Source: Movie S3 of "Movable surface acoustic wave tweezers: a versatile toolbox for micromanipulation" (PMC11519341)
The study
The authors build SAW tweezers in which the piezoelectric chip that makes the sound field sits on a motorised XY table, separate from the fluid channel, with a thin liquid layer coupling the two. The field can therefore be moved relative to the channel. They test it on particles, bubbles, droplets, cells and microorganisms.

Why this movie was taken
It belongs to the tests of an air bubble as a tool for acting on cells indirectly, rather than acting on the cells with the field alone. The cells in these tests are human leukaemia monocytic THP-1 cells, unlabelled, seen by light microscopy in one view. The large dark disc is presumably the air bubble. A printed label, circle and arrow mark "Targeted Cells" at the start. Input power in this set of experiments was 7.2 W; the SAW wavelength of the main transducer is 200 µm. Frame interval and scale are not given. Whether the liquid is still or flowing in this clip is not stated.

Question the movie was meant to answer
How do the bubble and the cells around it behave when the acoustic field is applied and moved?

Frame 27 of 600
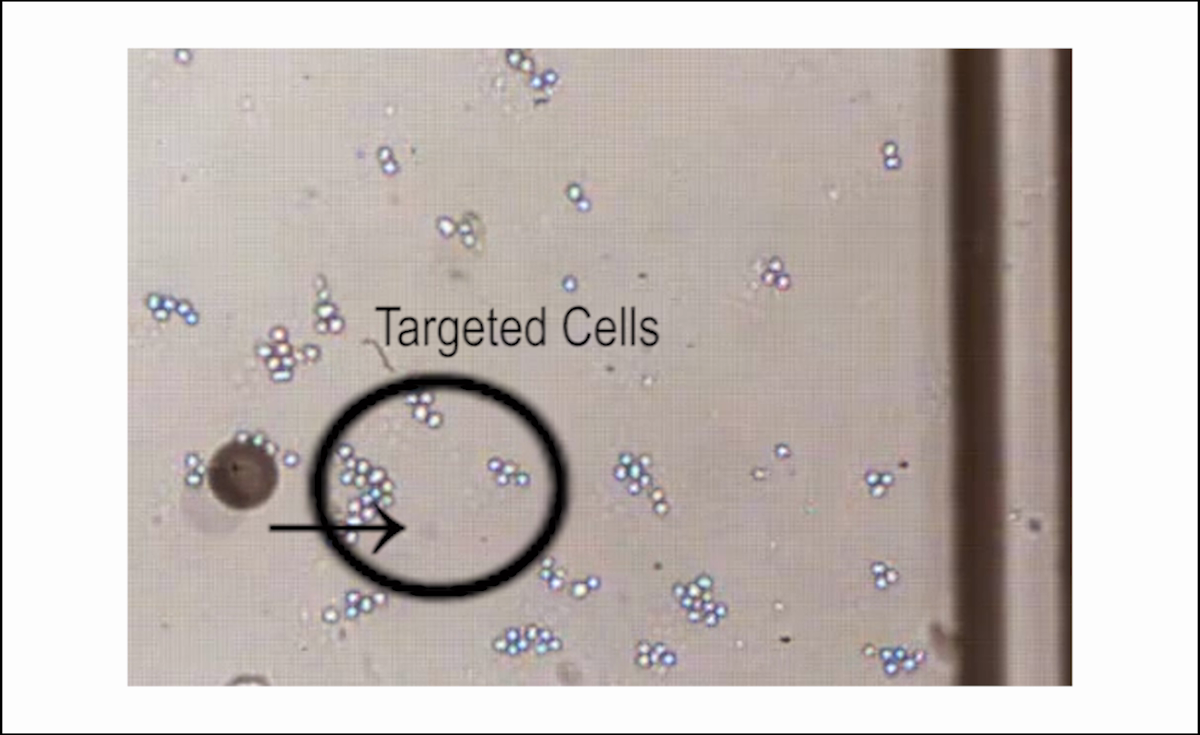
This is a suspension of THP-1 monocytic leukaemia cells sharing a fluid channel with what is presumably an air bubble. THP-1 cells normally grow unattached and stay rounded, as the refractile spheres here do, so modest fluid or acoustic forces can move them. Sound acts on them weakly because their density and compressibility are close to those of the medium. Gas differs far more from liquid, so the bubble should feel the field strongly. If the moving field carries the bubble, the bubble could act on cells by direct pushing, by scattered sound that attracts neighbours, or by streaming around its surface. The experiment probes which cells follow, and whether they stay together.

At this moment most cells sit in separate groups of two to about ten, with a few singles; the largest targeted group holds about fifteen. THP-1 cells often clump in culture, but acoustic gathering at pressure nodes could also produce such groups; one frame cannot separate these, or show whether the field is on. The dark bands ahead are probably electrode fingers of the transducer, which look alike in the same study's particle movie, so they belong to the chip and not to the channel. If the fingers repeat every half wavelength (100 µm), the cells are about 13 µm and the bubble about 65 µm across. The bubble, roughly five cell diameters wide, already has several cells along or close to its rim, so some association may precede the transport. The targeted groups lie ahead of it, along the arrow, still apart from it. Smooth, round outlines give no sign of gross damage, though viability is untested.

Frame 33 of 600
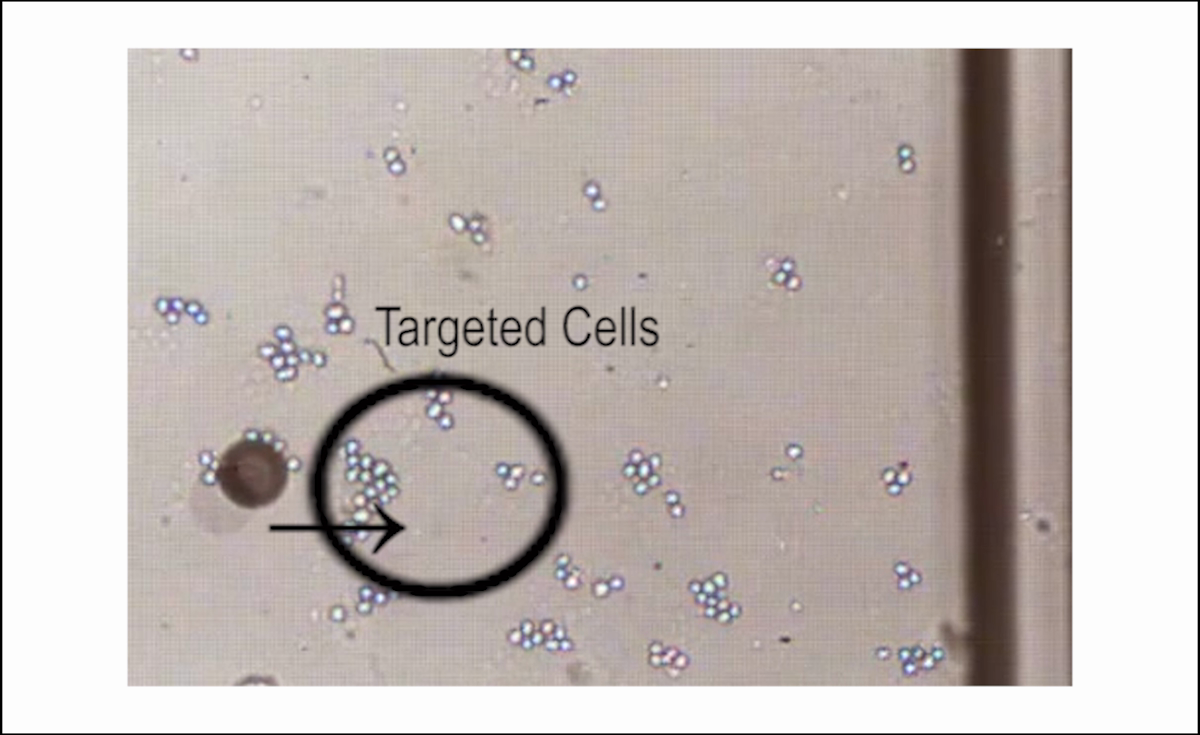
Most of the common displacement here is probably the channel shifting relative to the camera, not the bubble carrying cells. Marks fixed to the channel, the bubble, most cells and the transducer's dark band all shift by about 0.6 to 0.7 cell diameters in the arrow's direction, mainly in the second half of the interval, while other specks, probably in the optics, stay still. The starting chip may drag the channel along through the liquid layer that couples them. The bubble gains nothing on the band, and the gap to the largest targeted group barely closes.

On top of this shared shift, the cells move unequally. Several groups ahead of the bubble outpace the channel, by up to roughly a cell diameter. A pair near the far edge leaves its neighbours, and one cell in the smaller targeted group stands farther from its partners. Those cells were therefore not firmly bound together. Slow flow or local acoustic forces could cause this drift.

Cells beside the bubble seem to close slightly on its rim from both sides. Scattered-sound attraction or streaming could do this, but the change is under a cell diameter, so capture remains tentative.

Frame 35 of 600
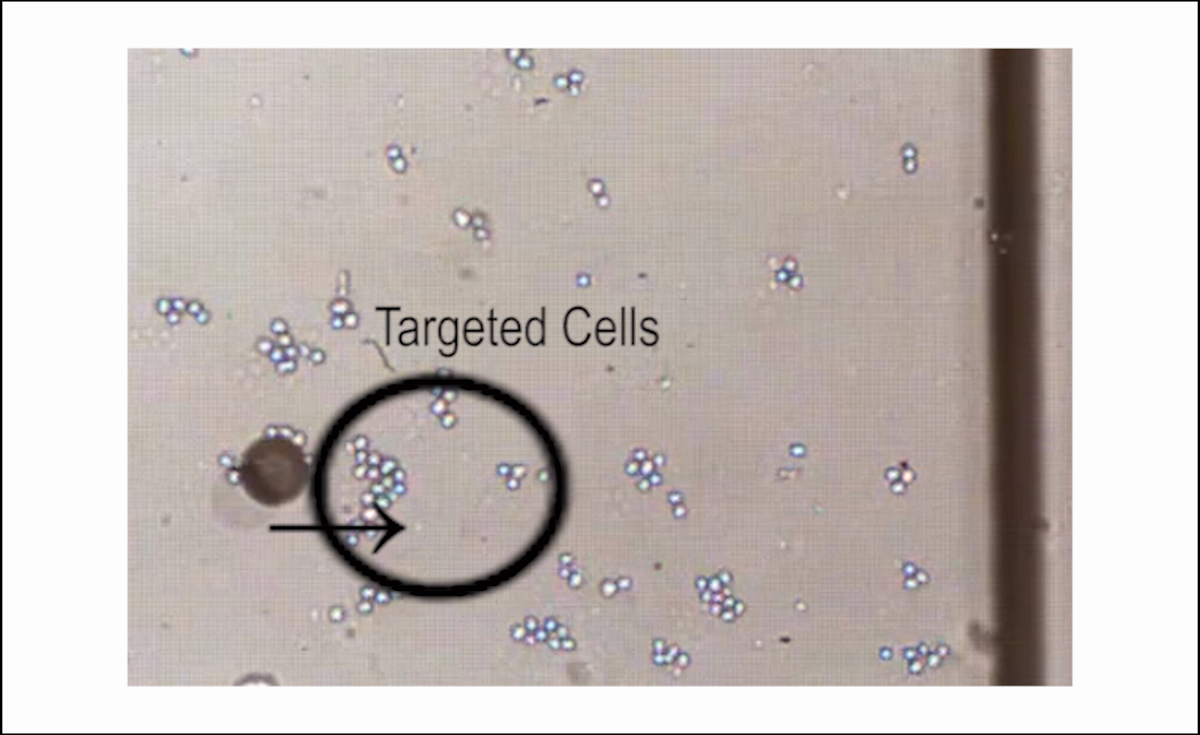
The bubble now travels relative to the cells, as expected if the moving sound field carries it. It advances about one and a half cell diameters in the arrow's direction, while most cells well away from it barely move. The transducer's dark band travels about two cell diameters, slightly farther than the bubble, yet the marks fixed to the channel now stay put. The chip is therefore sliding under a channel that has stopped shifting, as the design of these tweezers intends.

THP-1 cells on the bubble's upper and trailing rim keep close pace with it, so they are being transported. Scattered-sound attraction, streaming or adhesion could hold them there.

The bubble narrows its gap to the largest targeted group by roughly a cell diameter. That group already shifts ahead by about half a diameter, more than most cells. Since no contact is visible, displaced liquid, streaming or the field itself probably moves it. It remains uncaptured.

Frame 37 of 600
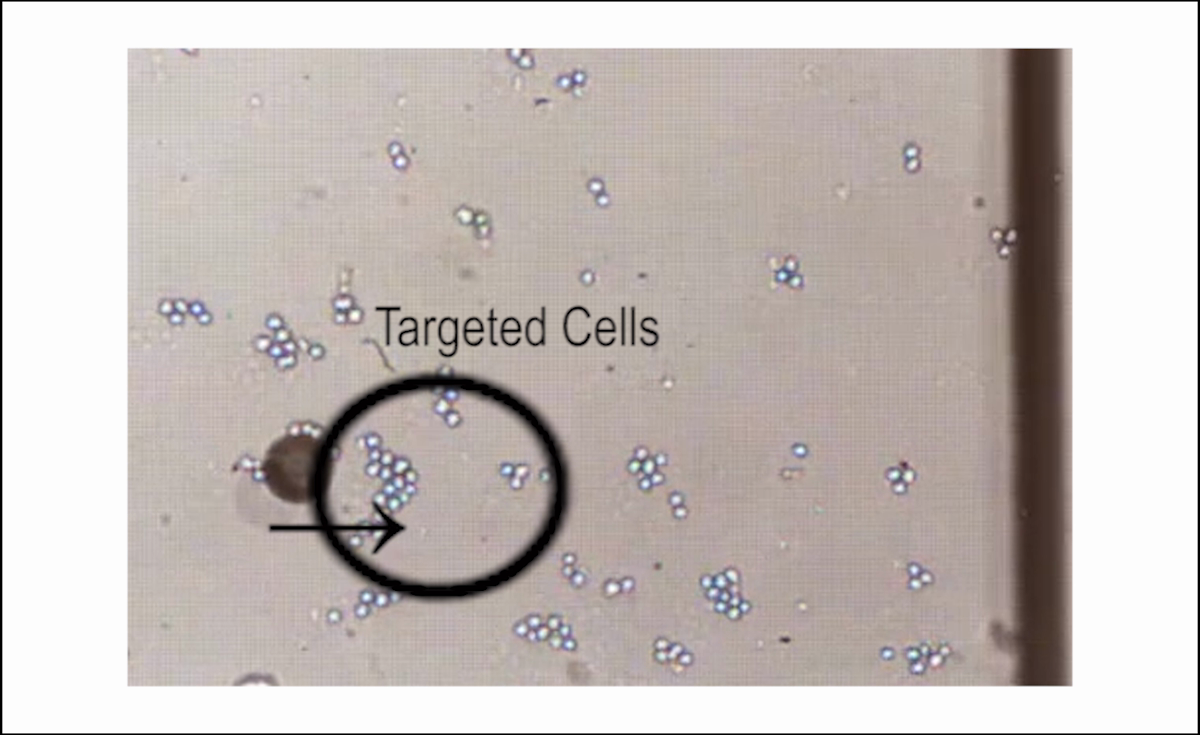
The bubble continues to follow the moving field, advancing another one and a half cell diameters or so. The THP-1 cells on its upper and trailing rim keep pace, so their attachment survives the drag of transport. The dark band moves almost equally far and uncovers a small cluster that stays nearly in place. This strengthens the reading that the band belongs to the chip, outside the cells' liquid.

The largest targeted group now moves ahead by about two-thirds of a cell diameter, several times more than distant cells. It loosens as it goes: cells near its lower end lag, so local forces exceed whatever holds them together. Cells to either side of the bubble's path barely move or slip slightly backward. Forward motion ahead with backflow at the sides would fit displaced liquid or streaming better than uniform channel flow, although the backward shift is small. The gap still narrows without visible contact, though the printed circle hides part of the leading rim.

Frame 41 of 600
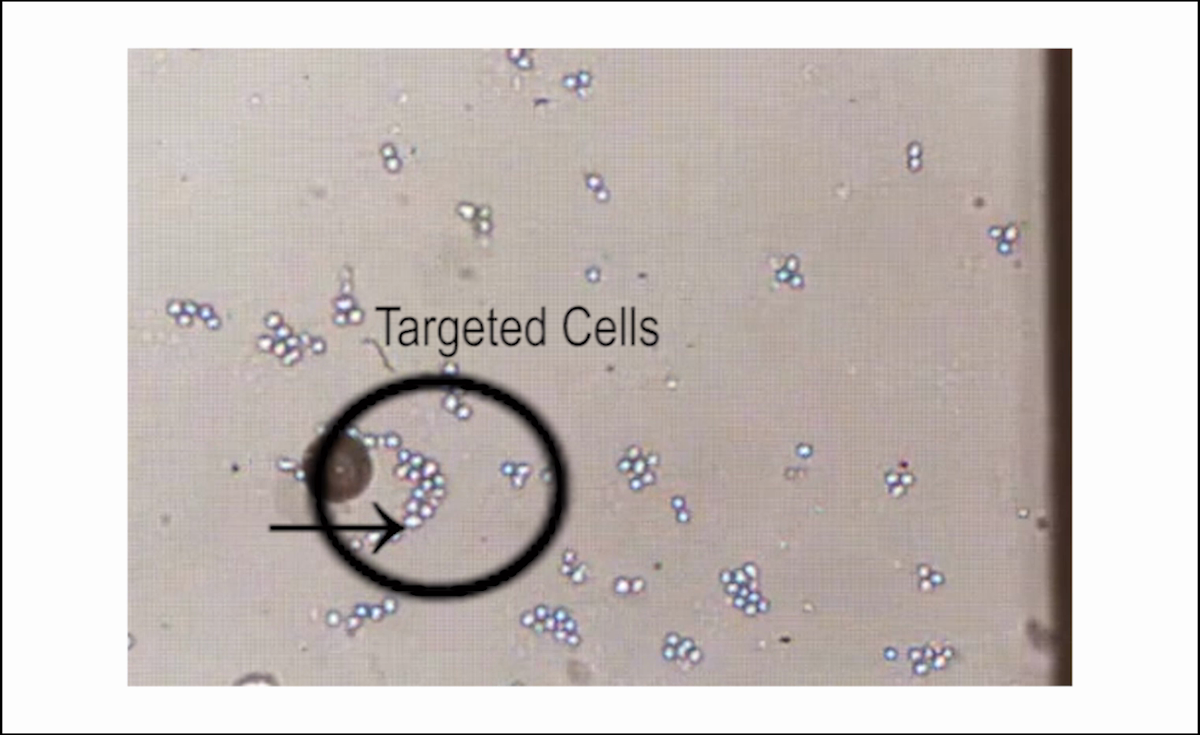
The bubble is now driving the largest targeted group ahead of it. The bubble follows the field for about three cell diameters, and the THP-1 cells in the group advance by about two and bend into an arc facing it. A clear gap still narrows between the bubble and most of the arc, so direct pushing is unlikely for those cells. Streaming around the bubble or displaced liquid probably moves them. Rounded, loosely held cells can slide past one another and take the shape of such a flow.

Cells trailing the bubble keep pace, while a short chain now links its upper rim to the arc. It could be rim cells reaching the group or group cells drawn inward; the printed circle obscures which.

The small targeted group just ahead barely moves, so the drive is short-ranged there. Yet a large group well away also shifts forward by over a diameter, and another slips slightly back. The field or its wider streaming therefore probably moves cells too, so backflow from the bubble alone is insufficient.

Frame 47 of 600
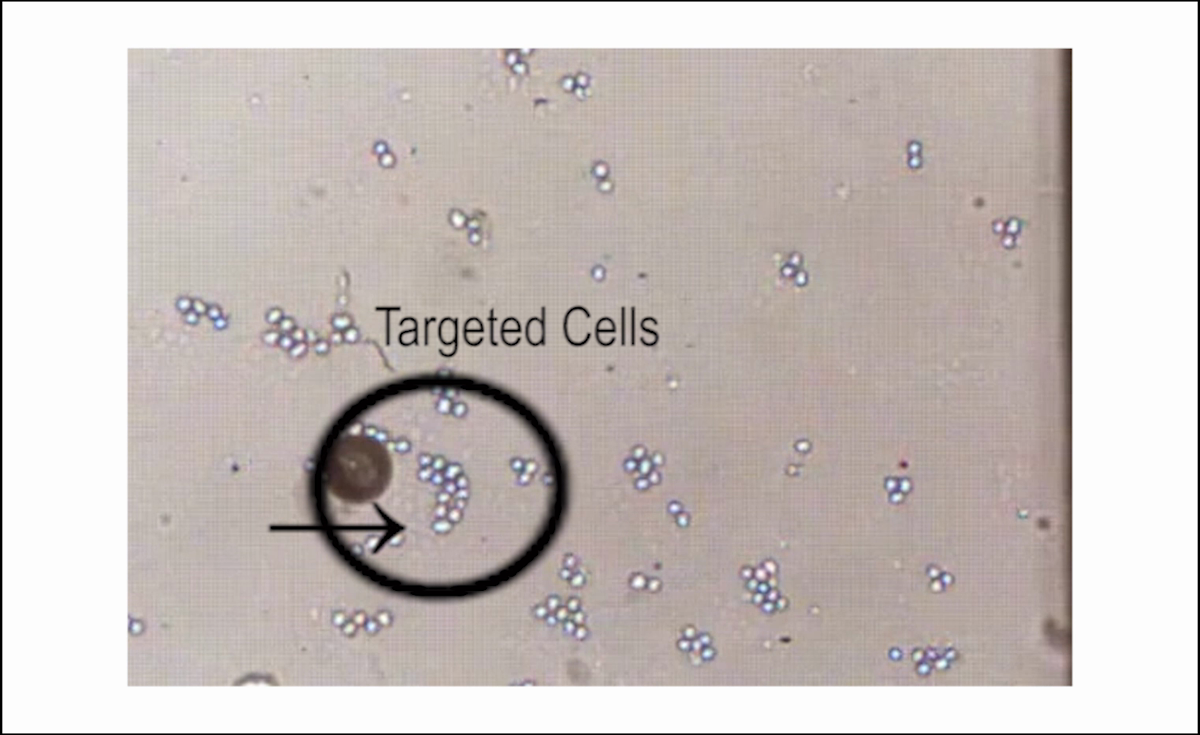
The moving bubble now drives the largest targeted group without catching it. The bubble slows, covering only about 1.3 cell diameters, as does the chip's dark band. Yet the THP-1 cells in the arc advance about 1.5 diameters, so the gap stops closing and perhaps widens slightly. Liquid displaced by the bubble should slow with it at this scale, so streaming around the bubble or direct acoustic force now looks likelier as the main drive. The arc keeps its curve and nears the small targeted group, which shifts about half a diameter.

The chain between bubble and arc opens, and its cells stay by the upper rim. They therefore probably belong to the bubble's captured cells, held by a different local force from the one moving the arc.

Groups well away below the bubble's path also advance about a diameter, while several above slip back slightly. Two groups above and behind the bubble come together. This uneven pattern suggests wider streaming or the field itself, not bubble action alone.

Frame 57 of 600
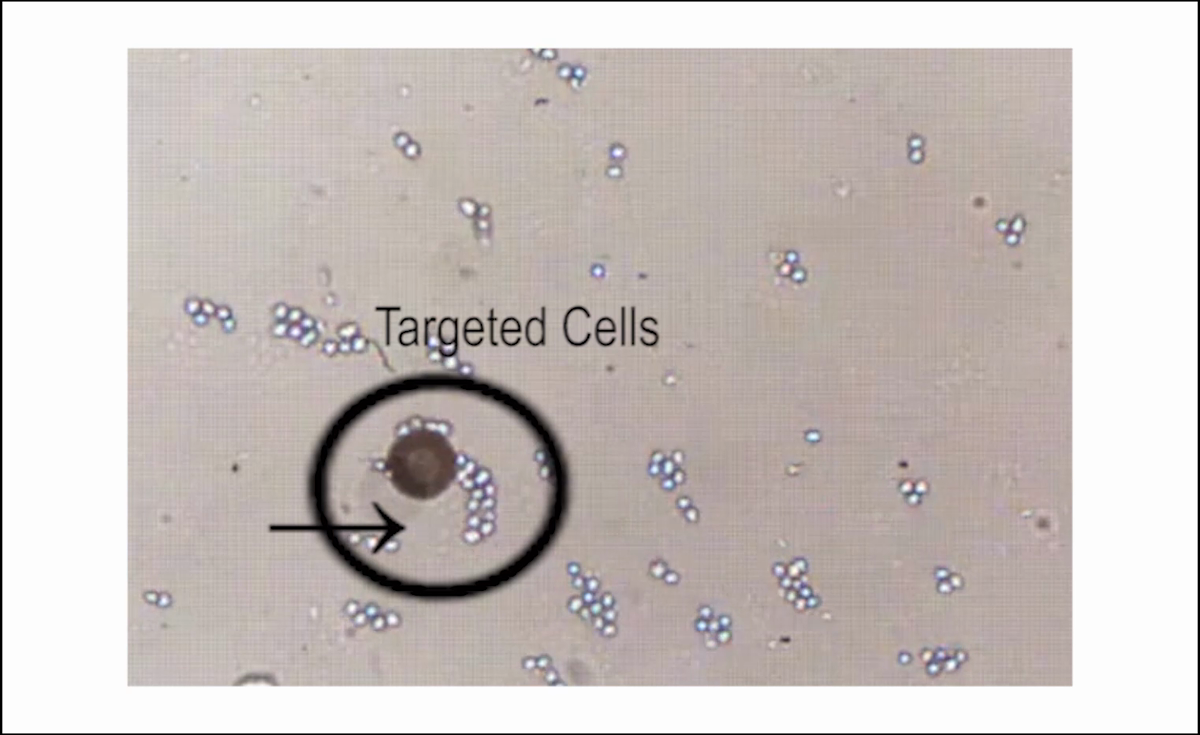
The bubble has now caught up with the largest targeted group and appears to touch it. It starts slowly, then covers about four and a half cell diameters at a fairly steady pace, while the THP-1 cells in the arc advance only about two to two and a half. The arc's upper end meets the leading rim; its lower cells remain across open liquid and pack into a straighter column. Contact comes only at the end, so direct pushing cannot explain most of this advance, though it could now begin.

Captured cells gather from a loose chain into a compact cap on the upper rim, and a trailing cell keeps pace. Scattered-sound attraction or streaming probably holds them there.

Several groups farther below advance about as much as the arc, and two merge, so much of its motion may come from wider streaming or the moving field. My earlier emphasis on the bubble driving it was too strong. A cluster beside the path moves outward by over two diameters, suggesting outward flow there.

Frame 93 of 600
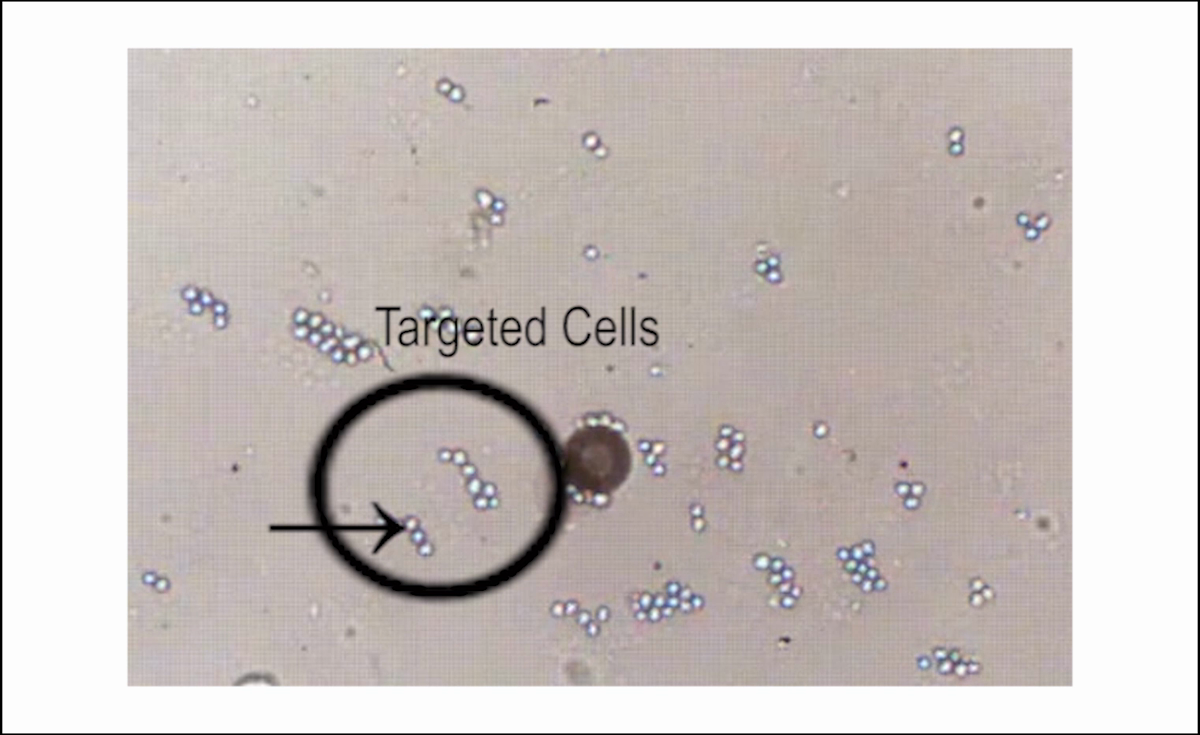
The bubble splits the largest targeted group on contact, capturing part of it and leaving the rest. THP-1 cells at the arc's upper end are drawn onto the leading rim and then shift to the lower rim, where several remain. About four lower cells detach early and stay behind, so attraction or streaming near the rim overcomes the cells' hold on one another.

In uneven bursts, the bubble covers about twelve cell diameters with captured cells gathered in caps on its upper and lower rims. Streaming or scattered sound probably stabilises those sites.

The small targeted group moves about seven or eight diameters ahead without visible contact, and the next group about four or five. Behind, the abandoned cells and nearby chains converge on the bubble's track, two joining together. Displaced liquid closing in behind would fit this, as would streaming. Groups well below still advance about five diameters, so wider flow or the field itself also contributes.

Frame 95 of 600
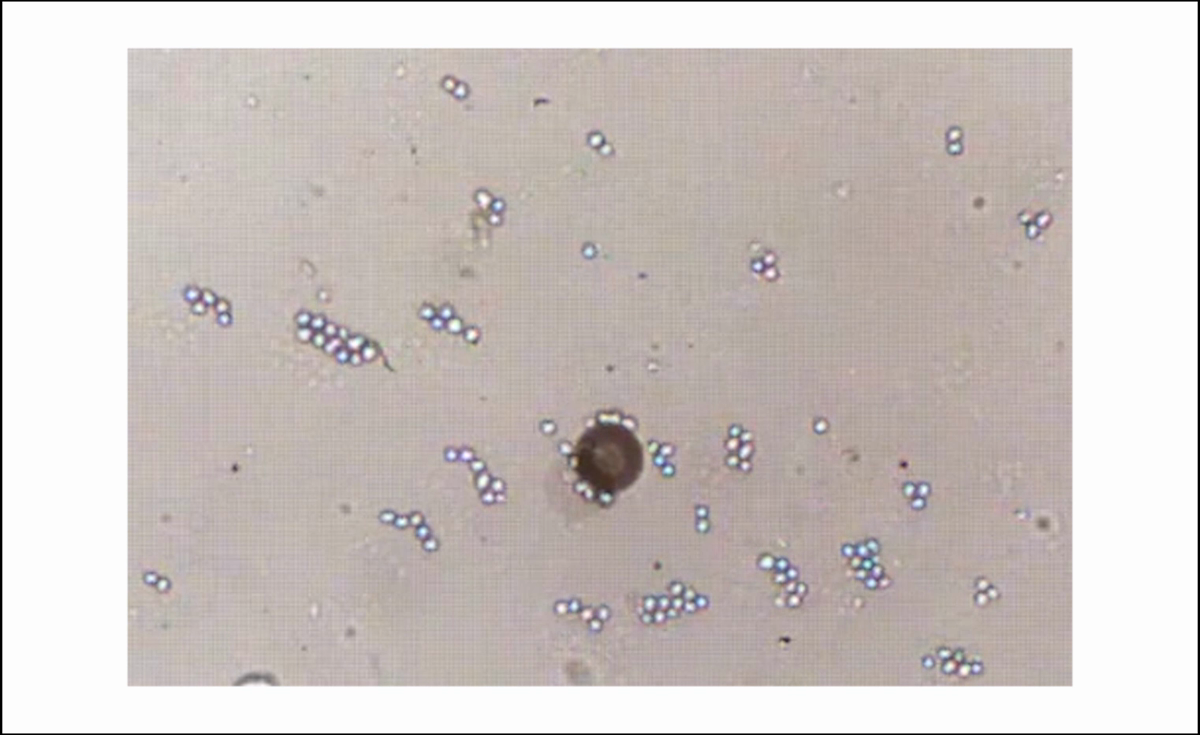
The bubble carries more THP-1 cells than the two caps I described. With the printed circle gone, a few cells are visible along its trailing rim, partly bridging the upper and lower caps, and a single cell sits just behind. My two-cap picture was partly an effect of that overlay, so these cells need not be new arrivals. The leading rim remains bare, which would fit drag or streaming sweeping captured cells toward the sides and rear, while scattered sound or adhesion probably keeps them near the surface.

The bubble advances about one cell diameter, nearly all in the second half of the interval. The small targeted group ahead moves almost as far, so a narrow liquid gap persists, and the next group moves about half a diameter. This graded response supports flow or displaced liquid pushing cells without contact. The abandoned chain also creeps forward, while a few cells above slip slightly back, so wider flow or the field still contributes.

